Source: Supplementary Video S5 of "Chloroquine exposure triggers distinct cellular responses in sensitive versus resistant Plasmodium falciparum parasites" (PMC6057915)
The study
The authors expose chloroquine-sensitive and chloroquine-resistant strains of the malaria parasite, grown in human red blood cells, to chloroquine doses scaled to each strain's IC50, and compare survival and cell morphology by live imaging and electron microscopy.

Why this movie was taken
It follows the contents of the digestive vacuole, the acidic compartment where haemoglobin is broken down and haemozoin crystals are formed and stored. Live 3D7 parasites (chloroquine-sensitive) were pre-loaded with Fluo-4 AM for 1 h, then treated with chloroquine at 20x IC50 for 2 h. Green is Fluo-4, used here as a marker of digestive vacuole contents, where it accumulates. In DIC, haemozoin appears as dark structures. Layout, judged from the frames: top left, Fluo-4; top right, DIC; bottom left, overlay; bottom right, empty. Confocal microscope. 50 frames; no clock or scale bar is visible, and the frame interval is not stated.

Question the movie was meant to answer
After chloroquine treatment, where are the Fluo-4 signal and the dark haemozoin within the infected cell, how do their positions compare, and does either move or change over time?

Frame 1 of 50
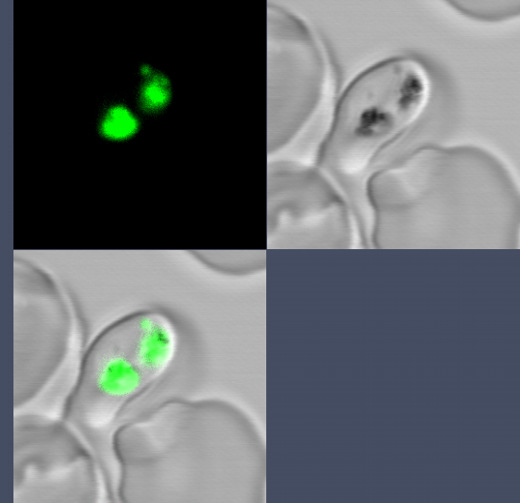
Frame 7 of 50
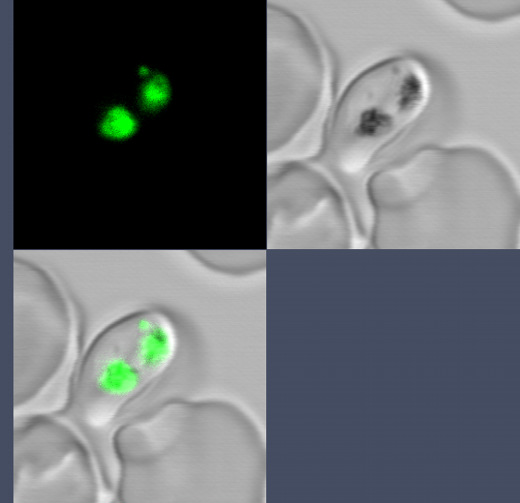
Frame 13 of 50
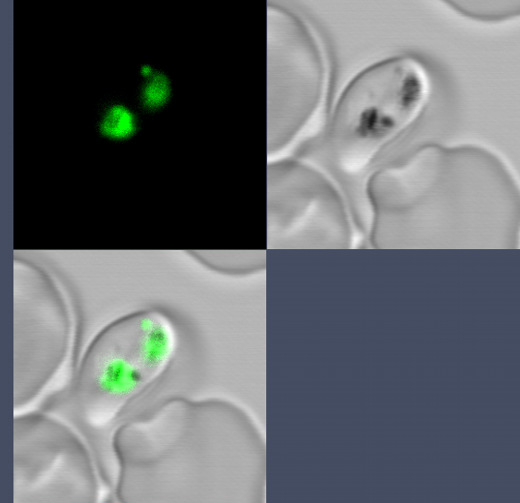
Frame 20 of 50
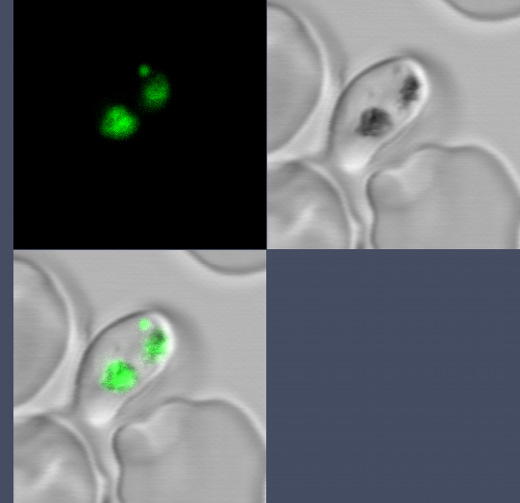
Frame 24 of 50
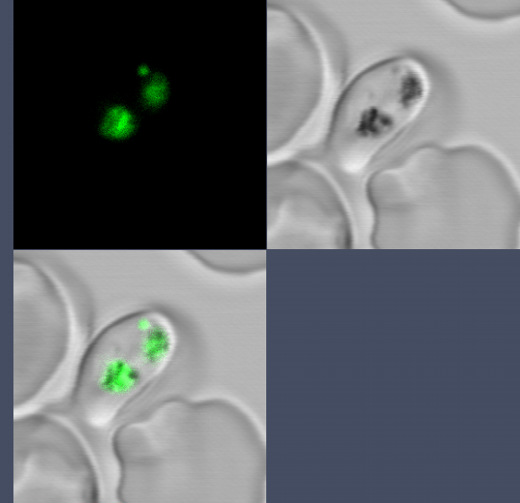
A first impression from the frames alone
The small dye-and-pigment body fades on a different course from the two main compartments. Seen: the body starts clearly dimmer than the end compartment, looks slightly brighter around frames 10-13, holds its signal until about frame 30, then fades slowly. The end compartment dims steadily from the start, so by about frame 13 the two match. Both were imaged in the same field with the same exposure. Known: Fluo-4 signal depends on calcium as well as dye amount, and acid pH weakens its calcium binding. Inference: uniform bleaching cannot be the whole explanation. The body may have a different pH, calcium level or bleaching environment, may receive dye, or may drift toward focus. If real, it would be a chemically distinct compartment and not just a small copy of the vacuole.

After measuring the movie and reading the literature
Tiny dye-filled parasite body skips early fading
In one chloroquine-treated malaria-infected red cell, one tiny dye-and-pigment body brightened slightly during the first half of the movie while both large digestive compartments were losing their glow, but in the second half all three faded at about the same rate, and the small body's brightness also followed its optical appearance, so different chemistry is not shown.

The decisive tests, a z-stack and a calcium- or pH-insensitive dye, cannot be run on this movie, and the paper's other four movies carry no dye. Everything here rests on one small body beside two large compartments in one infected cell.

The body is real. Its green and dark positions wander together (rho 0.89 and 0.98), and it is the body arrowed in the paper's Fig 5B, which the authors take to come from the digestive vacuole.

The first reader's observation holds. The body brightens by about 20% between frames 1-9 and 10-22 while both large compartments are already dimming. Over the movie it loses 24%, against 76% and 69%. The body never saturates; the large compartments clip early, which hides some of their loss. None of 1,120 overlapping patches of body size inside them rose.

The difference is an early one. In frames 1-25 the body differs from the two compartments by 5.0 and 3.4% per frame. In frames 26-50 the gap is about 0.3%, not distinguishable from zero against the end compartment, and in frames 35-50 the body fades faster than that compartment. A permanently slower-fading compartment is not what the raw data show.

There is also a confound. Frame to frame, the body dims when its own DIC spot darkens (rho -0.66; outside a shift null). Calcium or dye would not be expected to change transmitted light, so geometry is probably involved: the body moving in depth, or its crystal turning and shadowing it. This is local, since the cell's other faint spot does not share it. How much of the hump it explains depends on the slope: the fitted one trims the rise from 1.20 to 1.14, a steeper one, allowing for measurement error, to 1.05-1.08. No slope tried removed the early difference, but DIC contrast is not a depth gauge, so a purely optical account survives.

If the early difference is real, un-quenching of concentrated dye, a different pH or calcium, or early light damage to the large vacuoles would all fit. None was tested. Light sensitivity of the digestive vacuole is known from the same laboratory, and this paper's Methods guard against it. What remains unreported, as far as the figures, text and searches show, is one body's missing early loss.

Verdict: observation confirmed; chemical distinctness possible, not shown; low interest.

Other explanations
1. Geometry alone, with equal bleaching (about 25%). For: local coupling; equal rates late. Against: needs coupling of -4.3 early and +0.35 late. Not excluded, because DIC contrast is not a calibrated depth gauge. Whole-stage focus drift specifically is not favoured: two DIC spots' contrasts are uncorrelated frame to frame (rho 0.01) and the other spot is steady in frames 1-35; overall DIC sharpness does drop 4.81 to 4.41 by frames 11-15.

2. Crystal shadowing versus depth: not separable. In the large compartments darker DIC also goes with dimmer dye (rho 0.19-0.77 at 8 of 8 points, p<0.05 at 5). Fluorescence bleed-through into DIC is unlikely: DIC level does not follow the fluorescence decline.

3. Different pH or calcium in the body, or light-driven alkalinisation offsetting bleaching (about 10%). For: an early plateau; vacuoles are light sensitive. Against: rates converge late; no readout.

4. Self-quenching relieved by bleaching (about 10%). For: predicts exactly an early plateau then ordinary decay. Against: dye concentration unknown, no test.

5. Dye passed from the end compartment (under 5%). Cannot be tested; cytosol near the body displays 0.01-0.04 units but black is clipped.

6. Saturation, black offset, halo from the end compartment: rejected.

7. The large compartments, not the body, are the odd ones: light damage emptying them early. Compatible with the best reading; not tested.

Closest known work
Nearest, opened: PMC4196660 (passages). Same: Fluo-4 in the digestive vacuole, and a statement that the vacuole is very light sensitive under repeated imaging, so time series were avoided. Differs: no chloroquine-induced small bodies and no comparison of fading between bodies. Left as new: only that 1 small body did not share the early loss seen in 2 of 2 large compartments.
PMC6057915 (source, opened): same body, Fluo-4 and haemozoin co-localised; no time course.
PMC4501111 (opened, passages): Fluo-4 uptake by PfMDR1; no fading comparison seen.
PMC8794586 (opened, passages): methods review, Fluo-4 as a calcium-dependent reporter; no small-body kinetics seen.
PMC3520729 (opened, passages): quinine in a non-acidic compartment adjoining the acidic vacuole; different probe and structure.
PMC12146344 (not opened, search opening only): chloroquine and calcium efflux from the vacuole.
Wissing 2002 and Rohrbach 2005 (illumination and parasite pH, Fluo-4 calcium) seen only as citations in PMC4196660; they could contain closer data.

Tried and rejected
- Claim that the body fades several-fold more slowly throughout: dropped. Late raw rates are nearly equal, and in frames 35-50 the body is faster than the end compartment.
- Claim that geometry supplies most of the hump: weakened. True only for the steep coupling; the fitted slope removes about a quarter of the rise.
- First DIC-spot tracker failed (locked to a window corner); its contrast values and correlations are discarded, replaced by a LoG tracker.
- Saturation, display offset, halo, ROI drift and bleed-through do not explain the curves.
- Whole-stage focus drift not favoured.
- Repetition: impossible, 0 of 4 other movies have dye.
- Literature searches found no fading curve for small haemozoin bodies.

